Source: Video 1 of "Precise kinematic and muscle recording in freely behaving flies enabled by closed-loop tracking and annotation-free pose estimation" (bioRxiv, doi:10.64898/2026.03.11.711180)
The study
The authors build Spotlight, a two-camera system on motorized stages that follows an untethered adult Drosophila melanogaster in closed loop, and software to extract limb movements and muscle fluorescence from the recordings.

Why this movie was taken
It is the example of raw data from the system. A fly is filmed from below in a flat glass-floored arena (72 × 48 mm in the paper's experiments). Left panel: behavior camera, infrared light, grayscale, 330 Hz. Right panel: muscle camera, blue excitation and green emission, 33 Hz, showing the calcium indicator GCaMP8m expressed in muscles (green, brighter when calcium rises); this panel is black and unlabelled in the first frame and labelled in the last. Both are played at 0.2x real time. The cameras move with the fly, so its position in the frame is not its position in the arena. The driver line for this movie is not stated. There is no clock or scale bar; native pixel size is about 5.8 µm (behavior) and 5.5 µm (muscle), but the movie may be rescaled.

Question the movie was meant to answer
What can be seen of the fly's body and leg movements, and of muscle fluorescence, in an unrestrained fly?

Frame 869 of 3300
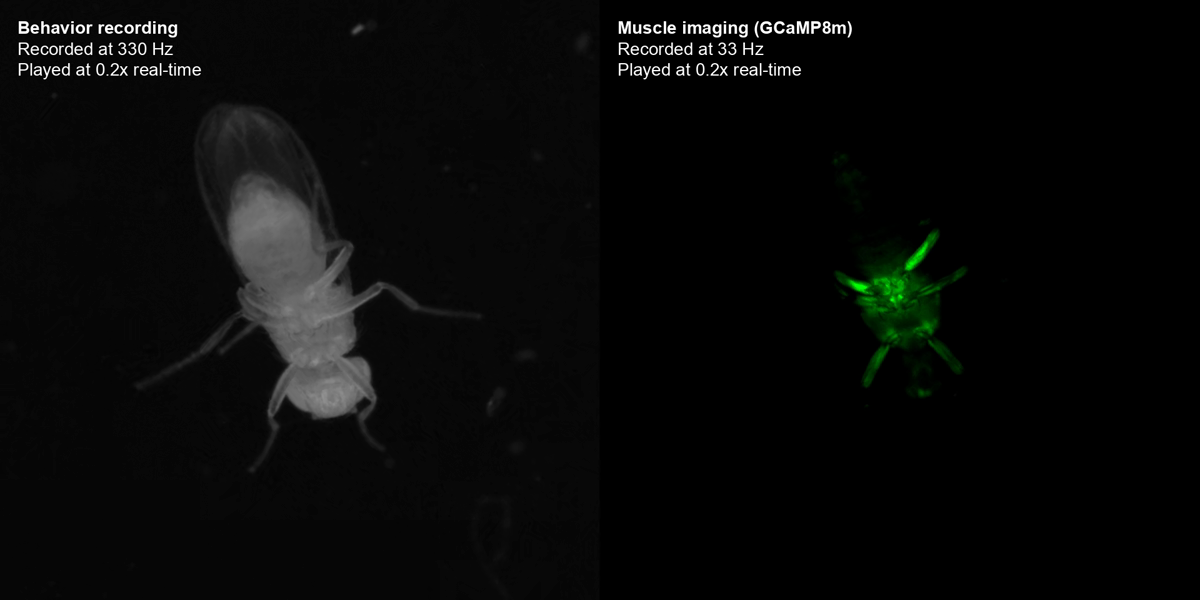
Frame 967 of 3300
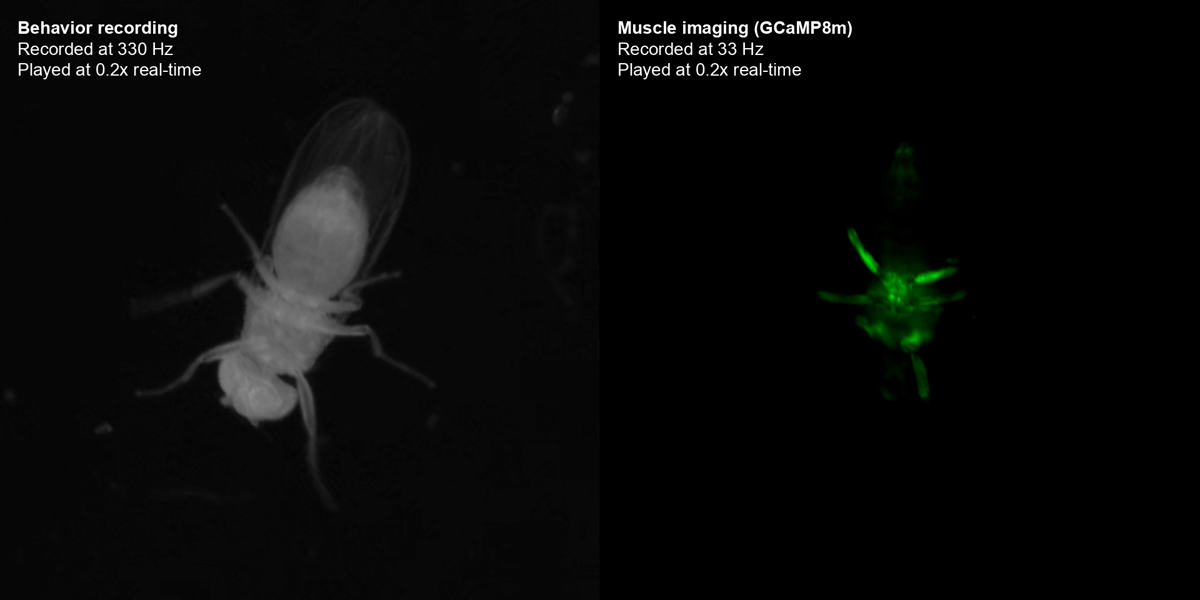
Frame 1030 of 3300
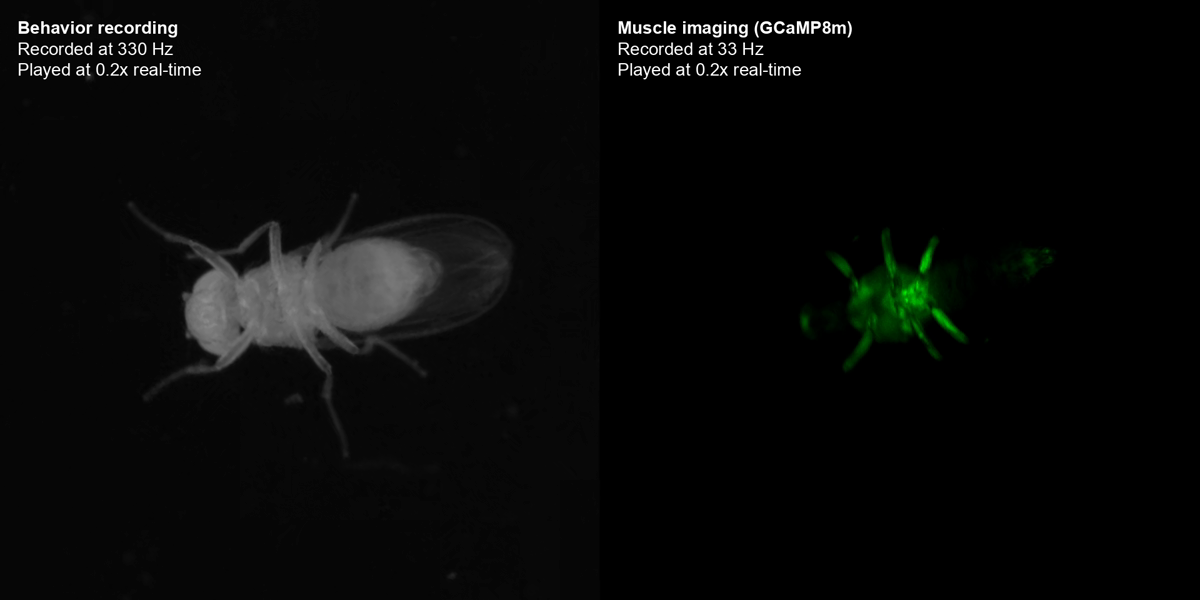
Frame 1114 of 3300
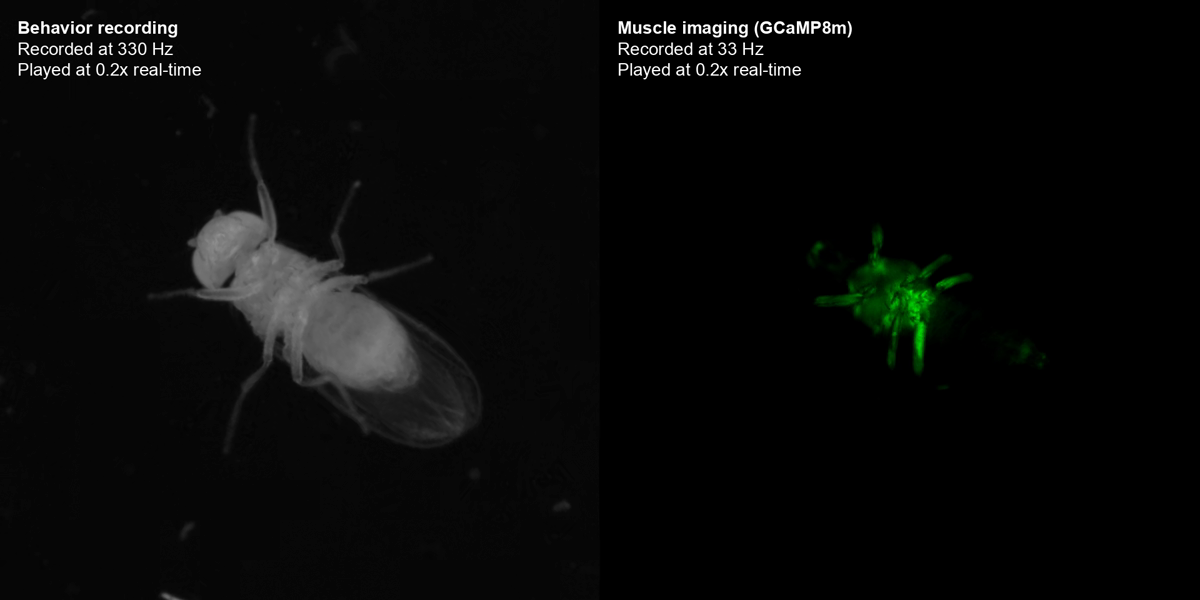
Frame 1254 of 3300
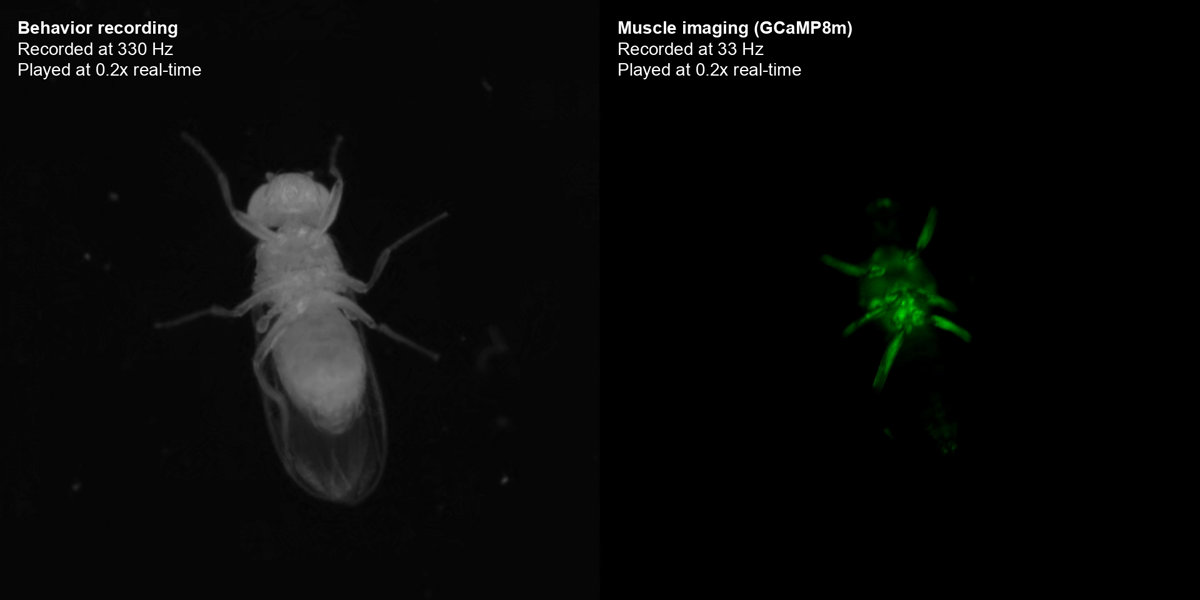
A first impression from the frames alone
Turn direction persists for seconds, with one clear large reversal, through halts, retreats and a wall visit. SEEN: adding the heading changes across the sheets, the fly turns roughly 230 degrees one way from about frame 754 to 1319 (about 1.7 s). It then turns roughly 500 degrees or more the other way to the end (about 6 s). The main interruption is about 20 degrees toward the probable wall. Halts and nose-up episodes do not reset the direction. KNOWN: individual flies can show turning biases, and local search includes looping paths. INFERENCE: a persistent steering state may outlast single halts. The earlier notes report 'the same way' piecemeal and do not add it up.

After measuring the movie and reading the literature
Fly's turn direction persisted, with one big reversal
In one ten-second recording of one fly, 19 of 23 successive strong turns kept the direction of the turn before, giving about 260-310 degrees one way and then about 530 degrees net the other way, but weaker turns and matched random sequences do not clearly support a lasting steering state, and the paper's Figure 3 already plots the reversal.

The deciding test, whether turn direction persists across many flies and minutes, cannot be run here: there is one fly, ten seconds and one large reversal. Within that, the fly does turn in long runs. Heading in all 550 decoded frames shows about 260 degrees of on-screen clockwise rotation in 1.5 s (frames 817-1309; 310 degrees from frame 589 if one small counter-swing is ignored), then about 530 degrees net counter-clockwise in the remaining 6 s. The first reader's sums were right. The pause in the second run is nearer 32 degrees, and two later counter-swings were missed.

I rebuilt the path from debris on the glass. The wall stays at one place, and the best-matched revisited debris agrees within about 0.35 mm over 121 mm. The reversal happens 12.8 mm from the only wall seen. The wall accounts for the interruption at frames 2281-2461, where both strong turns had the opposite sign, not for the runs. The first run is mostly separate saccades of 420-640 deg/s at about 10 mm/s; the second begins as faster, steadily curved walking at 19 mm/s with smaller saccades.

Does this show a steering state that outlasts halts? The movie cannot say. Of 23 successive strong turns 19 kept their sign (p=0.001), but with weaker turns it is 20 of 31 (p=0.09). Surrogates with the same turn-rate spectrum often give equally long runs at a 30-degree tolerance (p=0.69), less often at 40 degrees (p=0.06); block shuffles at 40 degrees, and of the whole V-shaped trace, give p of 0.004 or less, which speaks for slow structure. Correlation in turn rate is nearly gone by 1 s. Sign was kept at 3 of 3 informative pauses, yet the one large reversal came soon after one of them. Nose-up episodes were not scored. No cause was tested.

The clockwise loop returned to 0.7 mm from an earlier halt before the reversal. That looks like a search loop, but one return may be chance.

The paper partly contains this. Image matching identifies Video 6, hence the 2-s sequence in Figure 3b, as frames 1015-1675 of this movie: the same reversal, described as a rapid turn and subsequent curved walking. Persistence is not discussed in the passages read. Video 6 is therefore not an independent repeat, and no other movie supplied one.

Saccades and short turn correlation in walking flies are known, and chained same-direction turns are well shown in larval zebrafish. I judge this an ordinary stretch of walking, about 0.7 likely.

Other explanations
1. A persistent left/right steering state lasting seconds and surviving halts. For: 19 of 23 same-sign strong neighbours, 3 of 3 informative pauses with sign kept, V-shape test. Against: one large switch, 11 sign changes of 31 when weaker turns count (p=0.09), p=0.69 and 0.06 against spectrum-matched surrogates, picked after seeing the data. About 0.12.
2. Local search or return to a site. For: the clockwise loop goes out 6.7 mm and comes back to 0.7 mm (path error about 0.25-0.35 mm) from an earlier halt place (frame 433 versus 1213), and the reversal follows; no food source is described, and I saw none in the frames viewed. Against: 1 return, no control for chance; later the fly comes no nearer than 5.4 mm to it between about frame 3000 and the end. About 0.1.
3. Wall geometry. For: the 2281-2461 interruption and the +435 deg/s turn at 2485 occur within about 4 mm of the wall. Against: the reversal and most of the +357 deg arc happen 4-25 mm away. Explains the interruption, not the main runs. About 0.03; a second wall never in view cannot be wholly excluded.
4. Tracking or display artefact (flip, splice, camera rotation). Against: no heading jumps, the wall stays vertical and at one world position, debris closes loops. About 0.01.
5. Individual handedness. Against as sole cause: the same fly turned strongly both ways. May add to the net +297 deg. About 0.04.

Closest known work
Nearest opened, same animal: PMC5526672 (Katsov 2017; passages). Walking flies; rotational peaks every 250 +/- 110 ms, velocity autocorrelations nearly gone by 1 s, first-order Markov transitions suffice for short sequences, a five-state model accurate over about 4 s. Same: the time scales. Differs: turn sign was normalised in the segmentation, so left/right runs are not what those passages test.
Nearest opened, same pattern: PMC4841782 (Dunn 2016; passages). Larval zebrafish chain same-direction turns for about 6 s, then switch; a hindbrain region contributes; 19 fish and chance models.
PMC4205811 (Geurten 2014; opened): saccades in walking Drosophila, thresholded at 200 deg/s as here; the passages found do not treat runs of sign.
Not opened: PMC9178272 and PMC10248140 (individual turning bias in flies); PMC6279864 and PMC10281513 (return to a food site; no food known here); PMC12778575 (descending steering control in walking flies).
Left as new: only the unreplicated sequence of turn signs in one fly.

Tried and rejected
First dust tracking locked onto the fixed panel label; masked and redone. Wall geometry as the cause of the main runs: rejected by the rebuilt path. Hind-leg calcium asymmetry following turn direction: not seen (r = -0.08 to 0.17), but crude regions and no positive control, so not evidence of absence. Matching Videos 4 and 5 to Video 1: technical failure. Halts resetting direction: 3 of 3 informative pauses kept sign, too few to test. Nose-up and retreat episodes: not scored. Persistence across flies: cannot be run, no other walking fly in the movies opened.

